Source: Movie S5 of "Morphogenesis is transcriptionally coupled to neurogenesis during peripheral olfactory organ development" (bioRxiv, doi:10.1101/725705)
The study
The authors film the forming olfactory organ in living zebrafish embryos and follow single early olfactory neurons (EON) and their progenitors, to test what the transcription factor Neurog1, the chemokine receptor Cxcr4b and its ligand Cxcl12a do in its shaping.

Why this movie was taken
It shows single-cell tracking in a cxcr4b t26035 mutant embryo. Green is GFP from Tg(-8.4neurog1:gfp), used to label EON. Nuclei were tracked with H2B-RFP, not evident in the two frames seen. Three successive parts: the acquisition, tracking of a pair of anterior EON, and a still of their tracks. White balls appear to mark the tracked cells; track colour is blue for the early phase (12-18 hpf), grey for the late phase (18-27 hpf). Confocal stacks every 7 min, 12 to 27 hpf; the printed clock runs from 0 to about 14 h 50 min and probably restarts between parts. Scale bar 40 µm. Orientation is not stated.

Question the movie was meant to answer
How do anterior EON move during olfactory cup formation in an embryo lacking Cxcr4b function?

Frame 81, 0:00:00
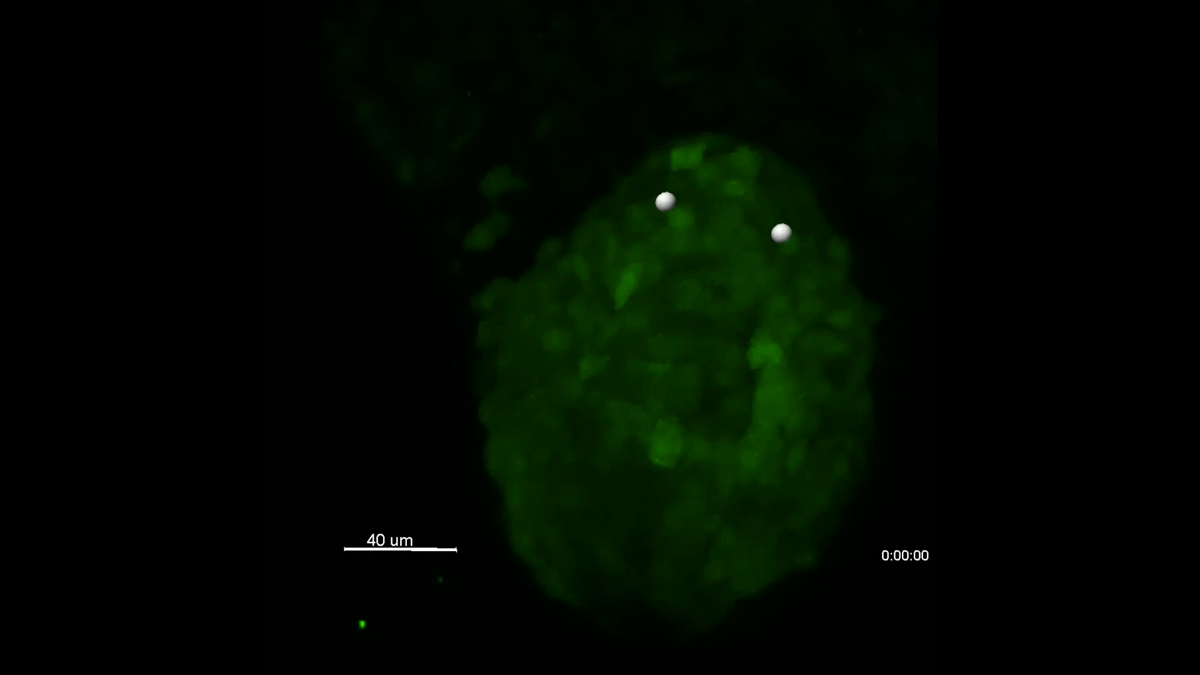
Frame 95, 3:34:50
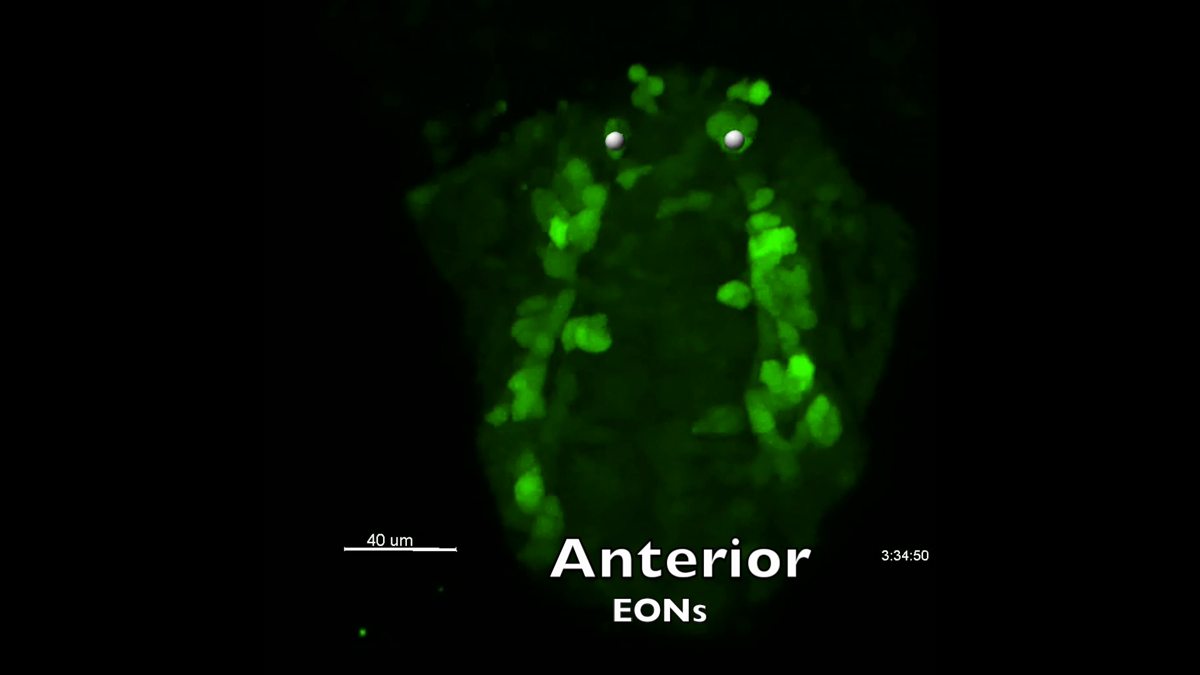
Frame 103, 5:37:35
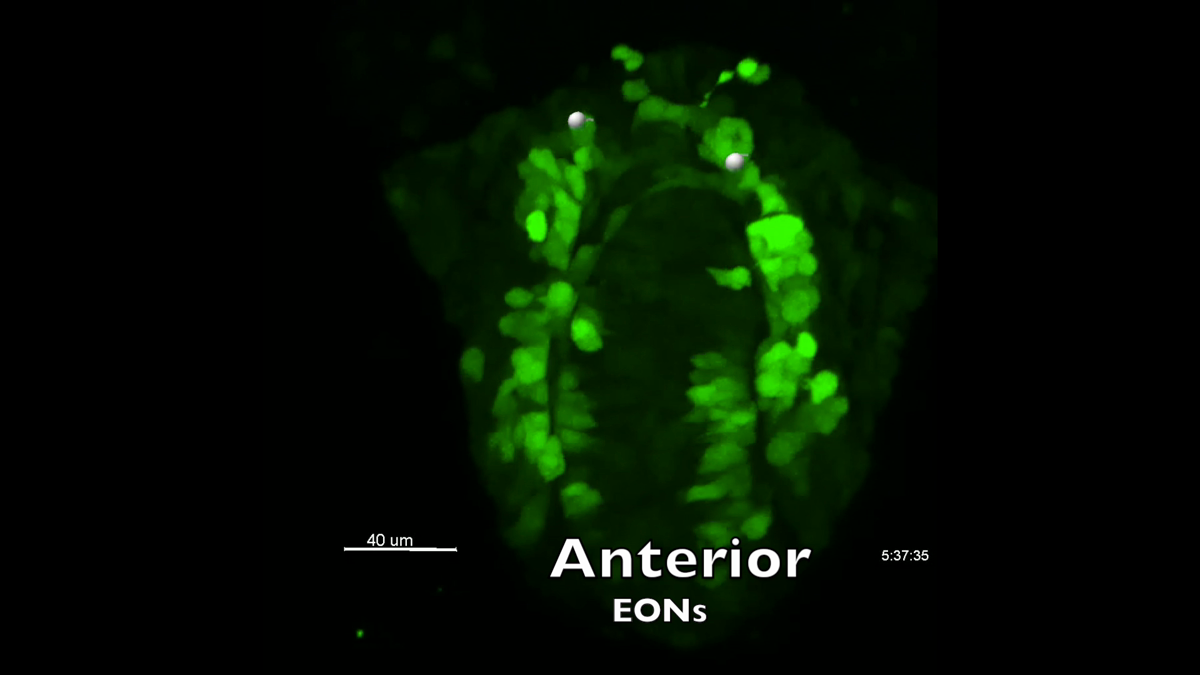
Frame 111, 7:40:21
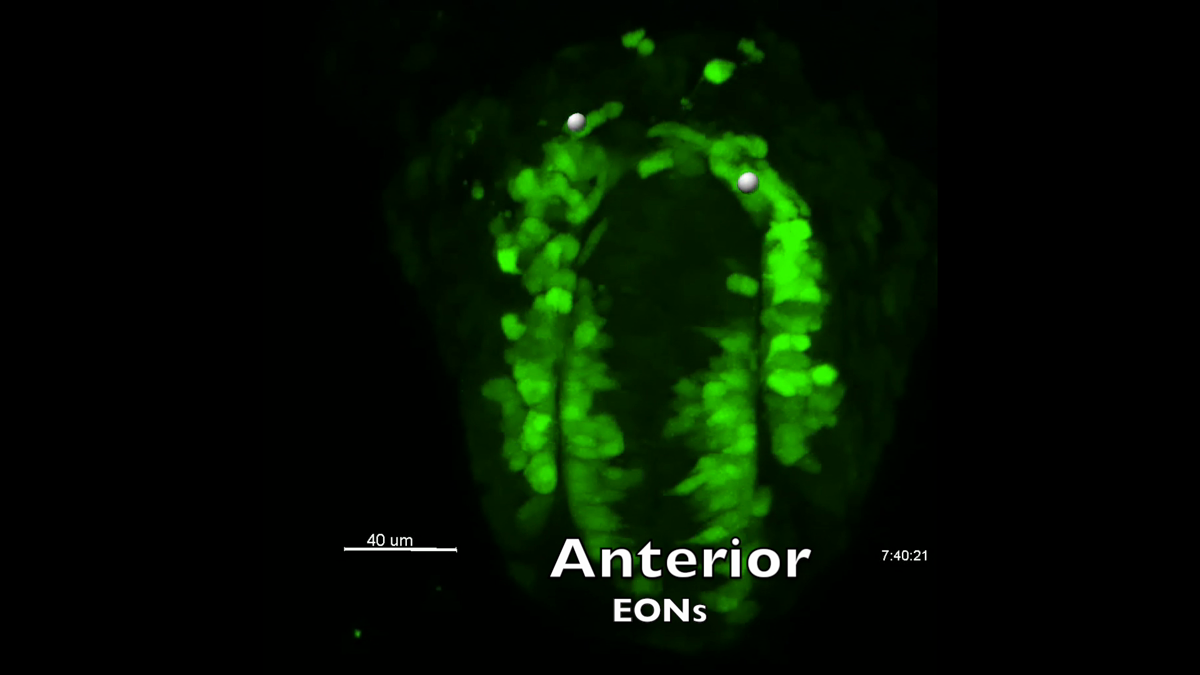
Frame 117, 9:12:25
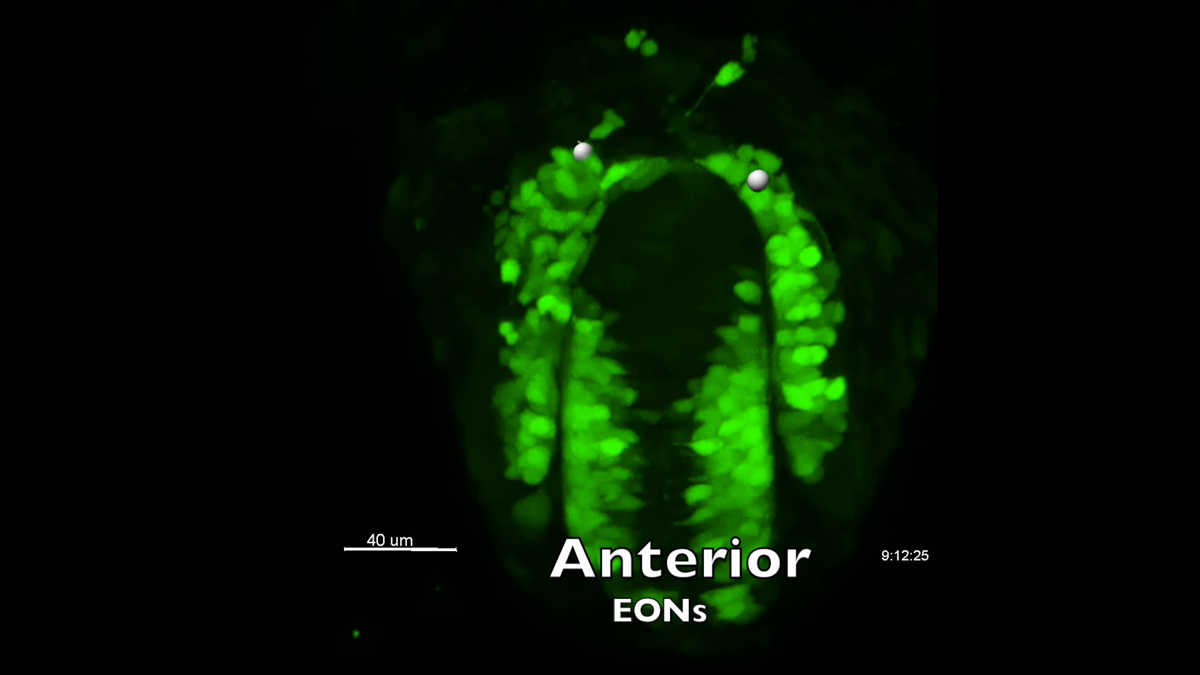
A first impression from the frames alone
The early forward detour of the tracked EON largely disappears when measured against the front-most labelled cells. Seen: up to about 5:37 both tracked cells go forward by roughly 25-30 µm. The front-most labelled cells, followed by eye from 0:00, go forward by a similar or slightly larger distance (roughly 35 µm). In that local frame the tracked cells hold position or slip slightly rearward. By 14:50 the looser-side cell has fallen some 45 µm further behind these front cells, although its position in the image is close to where it started. Inference: much of the apparent early misdirection may be head extension, and the net rearward gain may not be missing. This would change how the track still is read as a guidance defect. The front cells may themselves migrate, and their identity was judged by eye.

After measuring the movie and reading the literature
Mutant nose cells mostly ride a moving head
In one fish embryo lacking the chemokine receptor Cxcr4b, both tracked nose neurons that seem to go the wrong way early on end up, at six hours, about where the forward-moving head tissue beside them would have carried them, whereas four of five tracked control cells fell back against that flow.

Early olfactory neurons gather into a placode beside a brain that is itself moving. The movie plots two cxcr4b-mutant anterior EON in the image frame, where both go forward for about six hours and then return. The first reader suspected that the forward leg is mostly head movement.

Missing first: no 3D nuclear reference could be tracked, pitch was not corrected, and there is one embryo per mutant genotype.

The observation holds. At 5:37 the tracked cells have gained 29 and 25 µm; the two front-most cells about 37 and 32 by eye, or 30 and 29 by optical flow. The left EON ends about 44 µm further behind its front cell. A brain cell, an EON cluster, the eye corner and the head margin advance too, while a presumed external speck moves only 3-4 µm.

Subtracting midline flow at 6.1 h leaves both cxcr4b cells (2 of 2) within 10 µm of zero: +5/0 and -3/-9 (nearby/posterior reference; error about 8 µm). The right cell nevertheless outran the tissue by 8-14 µm at 2-3 h. Four of five control cells moved back by more than 16 µm under either reference; the fifth did not. So the first reader's second inference is not supported for 12-18 hpf: the rearward gain is missing. The detour reads less as going the wrong way and more as failing to move back, in this embryo.

Other mutants agree only partly. Neurog1 cells are near zero against nearby brain (2 of 2) but 12-19 µm behind posterior brain, overlapping controls. Both cxcl12a cells stay 11-19 µm ahead of nearby brain. No common rule for the three mutants is claimed.

Head advance also differed between movies at 6 h: about 25-30 µm in cxcr4b (18 in a two-point front bin), 34-41 in cxcl12a, 28-60 in neurog1, 12-20 in control, and -19 to +6 in control/rescue. Starting states differ visibly, so staging, mounting or pitch could cause this. The paper uses skin as reference, which shows little genotype difference and so argues against a large shift; but wild-type skin is known to be diffusive while brain moves forward. In S5B all three cxcr4b cohorts sit further forward than control (by eye). The frame-free AP length (S4A) keeps the convergence defect real.

Breau et al. already describe anterior brain movement and largely independent placode tracks in wild type. The tissue-subtracted mutant tracks were not seen in the source or in the papers opened. Passive transport and loss of active migration remain inferences, to be tested with brain and eye nuclei in 3D in stage-matched replicates.

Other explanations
1. Active misdirected forward migration: 0 of 2 cxcr4b and 0 of 2 neurog1 cells keep a forward residue above error at 6.1 h, but 1 of 2 cxcr4b cells shows a transient one and 2 of 2 cxcl12a cells keep one. About 0.2 as the main cause in this movie.
2. First reader's stronger claim that the net rearward gain is not missing: not supported for 12-18 hpf (corrected 0/2 cxcr4b cells back by more than 10 µm, against 4/5 control). Fair only for the late phase, when both cells return. About 0.1.
3. Front cells migrate forward by themselves: possible in part, but brain, eye corner, EON cluster and margin move similarly. About 0.05 as the explanation.
4. Stage drift: speck moves only 3-4 µm and rearward, unlikely.
5. Pitch rotation, perspective rendering or staging: not tested. Ball area ranges 164-304 px, so depth or perspective changes. The control starts with EON columns visible; cxcr4b is almost unlabelled. About 0.5 that these contribute to the head-advance difference between embryos.

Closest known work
Nearest: PMC5561127 (Breau et al. 2017), passages opened. Same: wild-type brain cells move anteriorly while skin is diffusive; it cites earlier work that placode and telencephalon move anteriorly together in early somitogenesis. Differs: its placode tracks did not correlate with brain except partly posteriorly, which tells against simple passive transport in wild type from 12 somites; no cxcr4b, cxcl12a or neurog1 mutant comparison in the passages read. It calls Cxcl12a/Cxcr4b a candidate upstream of active convergence. Left as new: tissue-subtracted tracks in the mutants.
PMC10463262 (IR-LEGO protocol), passages opened: same group; no brain-frame analysis seen; cites the source as Development 2020, which I did not open.
PMC11666240 (laminin mutant, placode and brain movements): search entry only, not opened. Miyasaka et al. 2007: known only through the source's citation.

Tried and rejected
Stage drift. Front cells as sole reference: replaced by midline flow and other features. Front-edge flow bin in cxcr4b (18 µm, 2 points) reported but not relied on. Single-nucleus reading of the H2B-RFP kymograph: too crowded. GFP and H2B-RFP flow in the control agree within 2 µm in the three rear bins at 6 h, within 6 µm at the front. Scale for S1 was set at 2.7 px/µm in a check before measurement; the bar gives about 2.4-2.5, so its flow is about 10% low; it is not used. Control/rescue flow depends on the band (-19 to +6; a check: about +3 to +7), so it is a weak reference. Movies S2 and S7 not opened.

